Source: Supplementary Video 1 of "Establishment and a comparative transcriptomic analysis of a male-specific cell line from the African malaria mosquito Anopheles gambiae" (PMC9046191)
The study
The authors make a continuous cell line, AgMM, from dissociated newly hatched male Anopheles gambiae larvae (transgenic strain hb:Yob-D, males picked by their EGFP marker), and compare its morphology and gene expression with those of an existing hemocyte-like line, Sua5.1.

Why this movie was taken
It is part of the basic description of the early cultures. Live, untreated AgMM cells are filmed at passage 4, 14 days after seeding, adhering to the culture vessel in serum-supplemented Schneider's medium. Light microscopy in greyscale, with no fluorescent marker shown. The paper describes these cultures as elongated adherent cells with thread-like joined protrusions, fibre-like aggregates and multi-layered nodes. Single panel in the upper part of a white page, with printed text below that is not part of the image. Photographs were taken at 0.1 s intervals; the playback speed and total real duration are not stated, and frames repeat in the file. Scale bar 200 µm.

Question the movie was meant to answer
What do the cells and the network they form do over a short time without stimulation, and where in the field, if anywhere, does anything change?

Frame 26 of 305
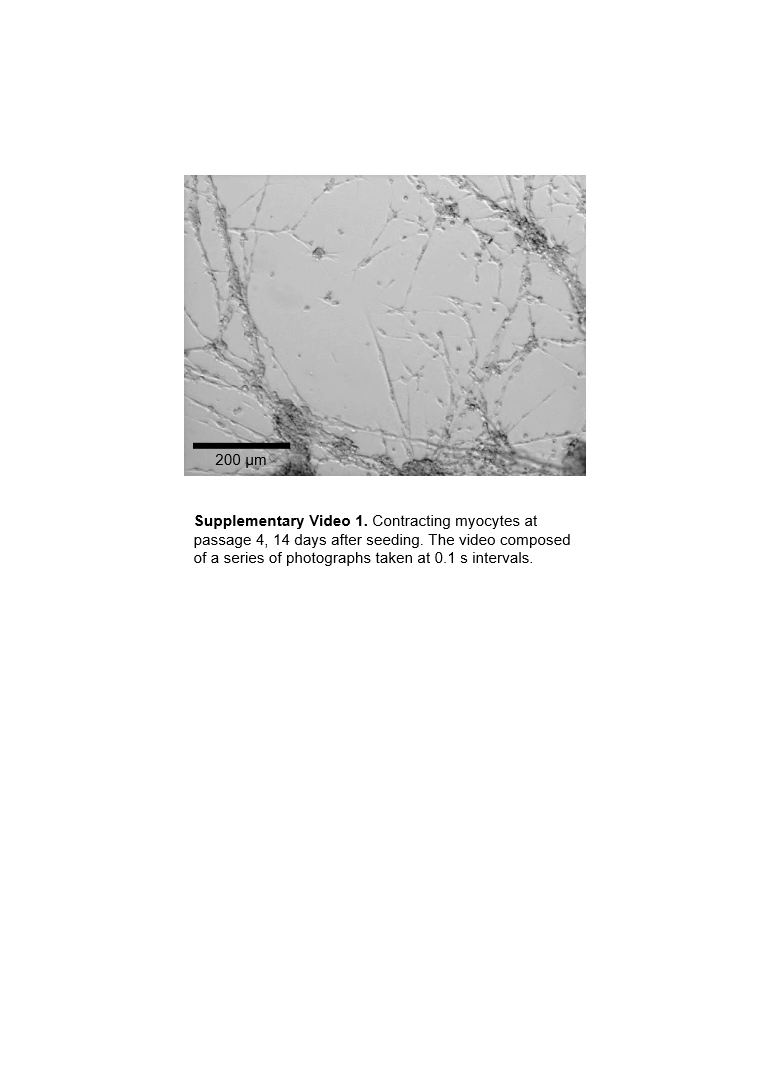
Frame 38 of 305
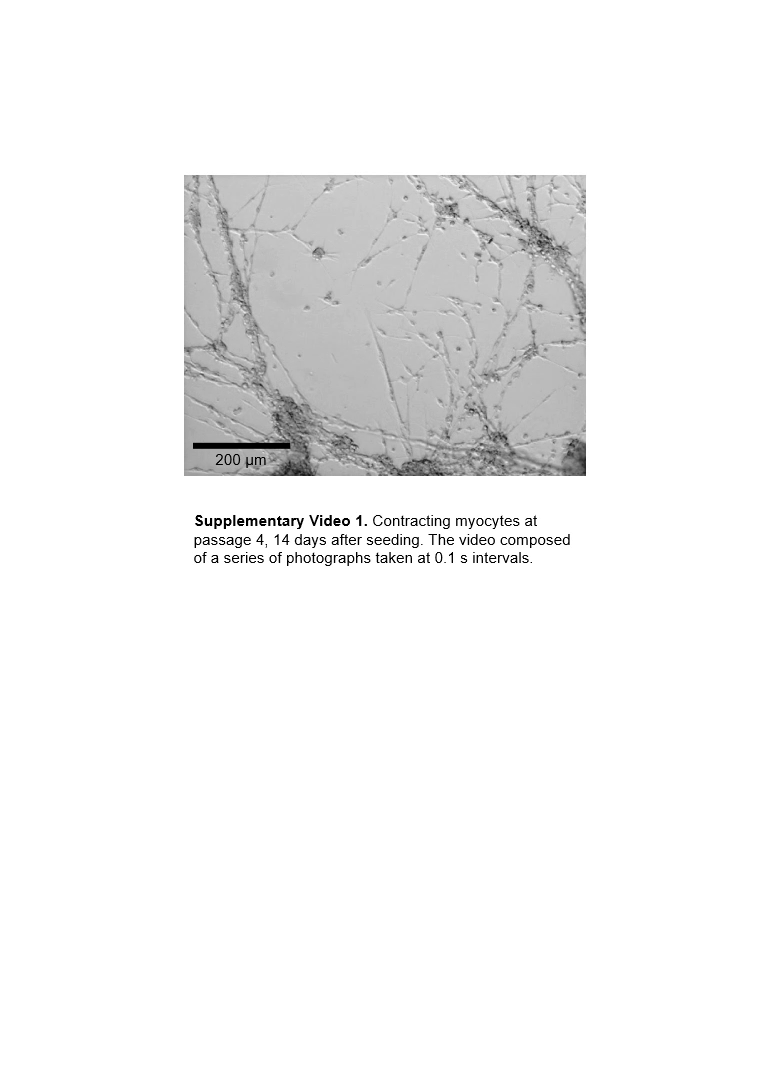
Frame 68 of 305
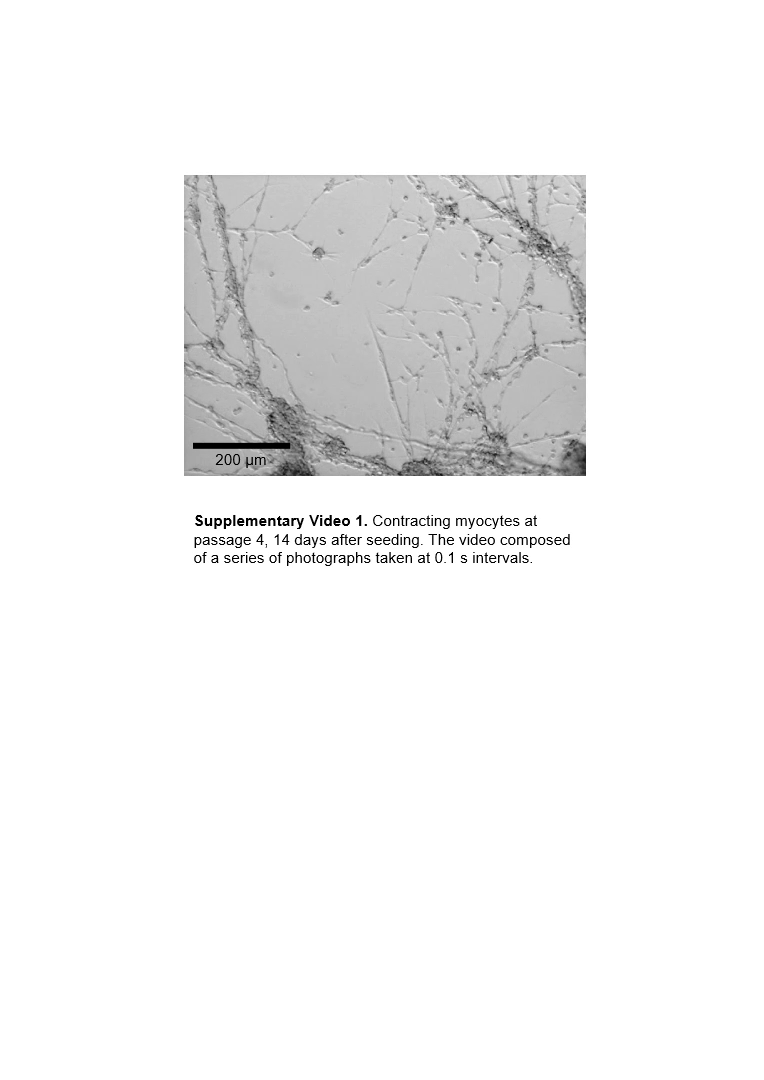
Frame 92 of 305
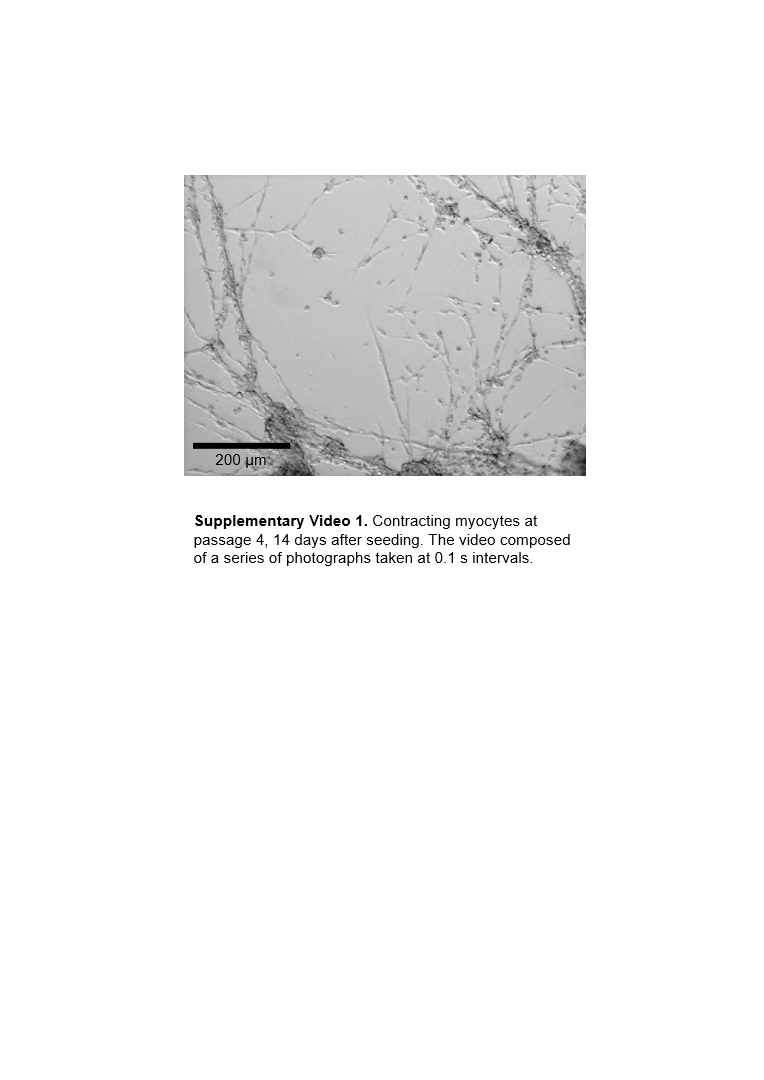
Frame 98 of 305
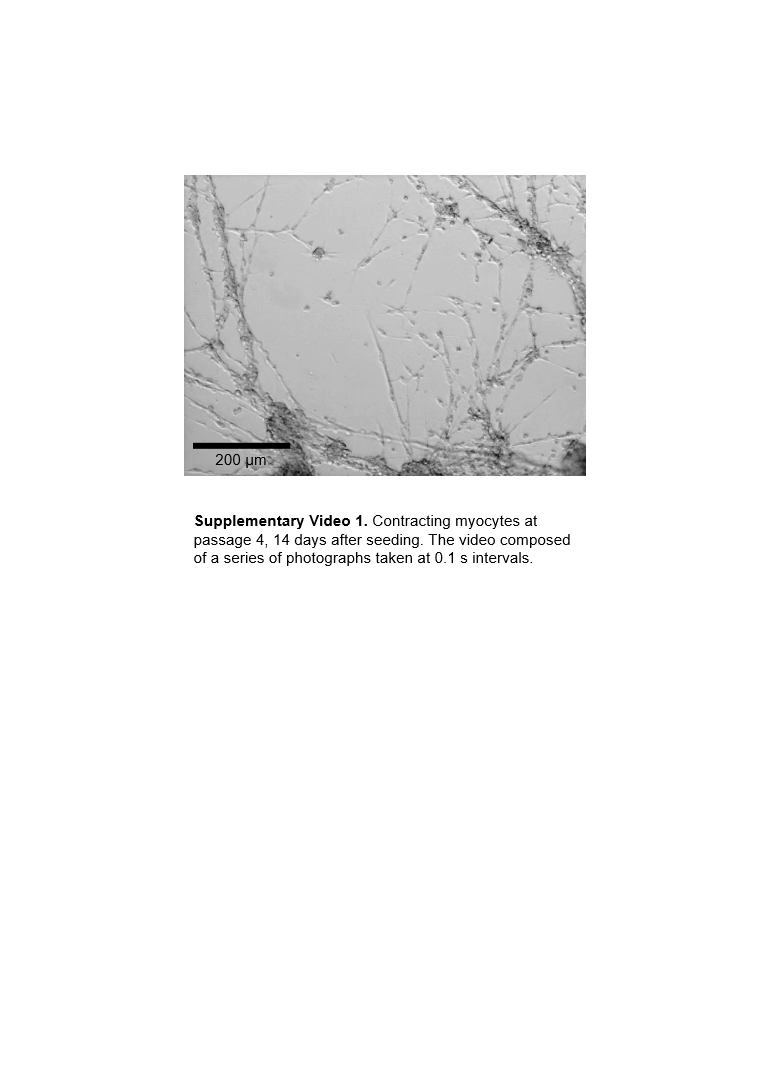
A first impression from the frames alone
The order of activation changes from beat to beat and ends in synchrony. Seen in frames: in the first beat the node moves first; in the beats at 80, 123 and 238 the strand and junction rise one photograph before the node; at 268, 286 and 298 they rise in the same step; at 189 the junction twitches without the node. A passive strand pulled by the node could not move first, so the strand probably holds its own contractile cells (inference). The change to synchrony coincides with the crowding of beats, which might mean that coupling strengthens or that one site takes over as pacemaker. Each lead is only one photograph, so sampling limits confidence.

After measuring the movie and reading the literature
Late beats look towed, not synchronised
In a twitching web of mosquito muscle cells, a short link between a node and the strand below it shortens 0.1 s before the node moves in three beats, but in the last three beats, when everything moves together, that link barely shortens and the strand appears to be pulled along from above.

AgMM cells form a web of cables, nodes and thin strands that twitch unprompted. Does the order of movement in the right-hand cable change from beat to beat and end in synchrony? No test of cause is possible here: there is one 5 s movie, no calcium signal, no staining, and only seven beats.

The file holds 50 photographs and loops. Background does not move, so steps of 4-10 px are real.

In three of three named beats (frames 80, 123, 238) strand and junction rise first, with the node moving about 1 px or less, and the node rises one photograph later. In the first beat all sites start together, which corrects the first reader. In three of three late beats all move in one step.

Position cannot tell a site that contracts from one that is pulled; length can. The node-strand distance shortens in four of four early beats and hardly in three of three late beats, with no overlap over nine tracking choices. A finer profile corrected my first reading: the strand itself does not shorten much. A short link at the node's lower edge does, and the strand and junction are carried with it. That the link is muscle is inferred; a fibre hidden under the node is possible.

In the late beats the thread above, the node and the upper strand move up together by 7-10 px, and the piece below is stretched. This looks like towing by a contraction above, partly off-frame, and not like stronger coupling. Against this, the node's pull failed to lift the junction in two of three earlier node steps, when the link was lengthening. The fall of movement with distance is clear only at 268. A link that contracts without shortening is not excluded. I give towing 70%.

Whether the link triggers the upper unit is open. Three of four large shortenings are followed by a node step (p about 0.01-0.02, chosen after looking, with one doubtful node step in the count), but none of eight weaker ones. Chance, stretch, conduction and stray neurons, which the authors suggest may have been present early, all remain.

The paper reports spontaneous contraction but, in the text read, all three figures and Supplementary Information 1, no timing or sites. Supplementary Information 2 was not available. The nearest paper opened describes irregularly contracting Manduca myotube networks. What is left as new is a small measurement in one cable. Calcium imaging of link, node and thread, or cutting the thread, would decide it.

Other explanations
1. Stronger coupling or one pacemaker makes both units contract together (first reader). For: beats crowd (0.3, then 0.2 s apart). Against: link shortens in 0 of 3 late beats beyond about 3 px. Isometric contraction untested. 20%.
2. Strand-then-node order is chance between independent units. 3 of 4 large shortenings are followed by a node step in the next photo; circular shift p = 0.02, random placement p = 0.01. Threshold and lag were chosen after looking; the node list includes a doubtful step at photo 36 (return from a downward excursion). 0 of 8 weaker shortening steps are followed by one. 40%.
3. Link shortening triggers the upper unit (stretch or conduction), or stray neurons drive both. Fits the 0.1 s lag; no test possible here. 40% that any such coupling exists.
4. The link is pulled into or under the node by a fibre hidden there. Not separable from a contracting link in these images; it is still active shortening near the node. 30% as the exact site.
5. Drift, loop or compression artefact. Against: background 0.0 px, steps of 4-10 px, continuous series. Under 5%. Leads shorter than 0.1 s are invisible in all beats.

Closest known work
PMC3280324 (nearest; passages opened): Manduca sexta embryonic myotubes form interconnected networks that contract spontaneously and irregularly, measured by frame differencing. Same: irregular contraction of a self-assembled insect muscle network. Different: no site-to-site order, and no separation of shortening from being towed, in the passages read.
PMC8178324 (passages opened): two joined cardiomyocyte clusters synchronise at a longer interval. Same question of coupled beating sites; different cells, and rhythm synchronisation is measured there, whereas here the late beats look towed.
PMC9541716 (abstract only): active force affects beat variability in cardiomyocyte cultures. PMC3394766 (abstract only): insect dorsal vessel as self-contracting actuator.
Left as new: only the per-beat order and link-length measurement in this one mosquito cable. Searches found no such measurement.

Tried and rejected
My own first reading, that the strand shortens along its length, was rejected: a check places the change in the short link at the node's edge. 'Node first' as onset in beat 1 was rejected. A smooth fall of movement with distance in every late beat was rejected (clear only at 268). Whole-movie template tracking failed at some sites (right cable, strand y 135-170, low site C), so photo-to-photo tracking was used. Chained tracks at the strand top and upper thread ended 14 and 10 px off, so only single steps were used there. The loop jump (photo 49 to 50) was discarded.

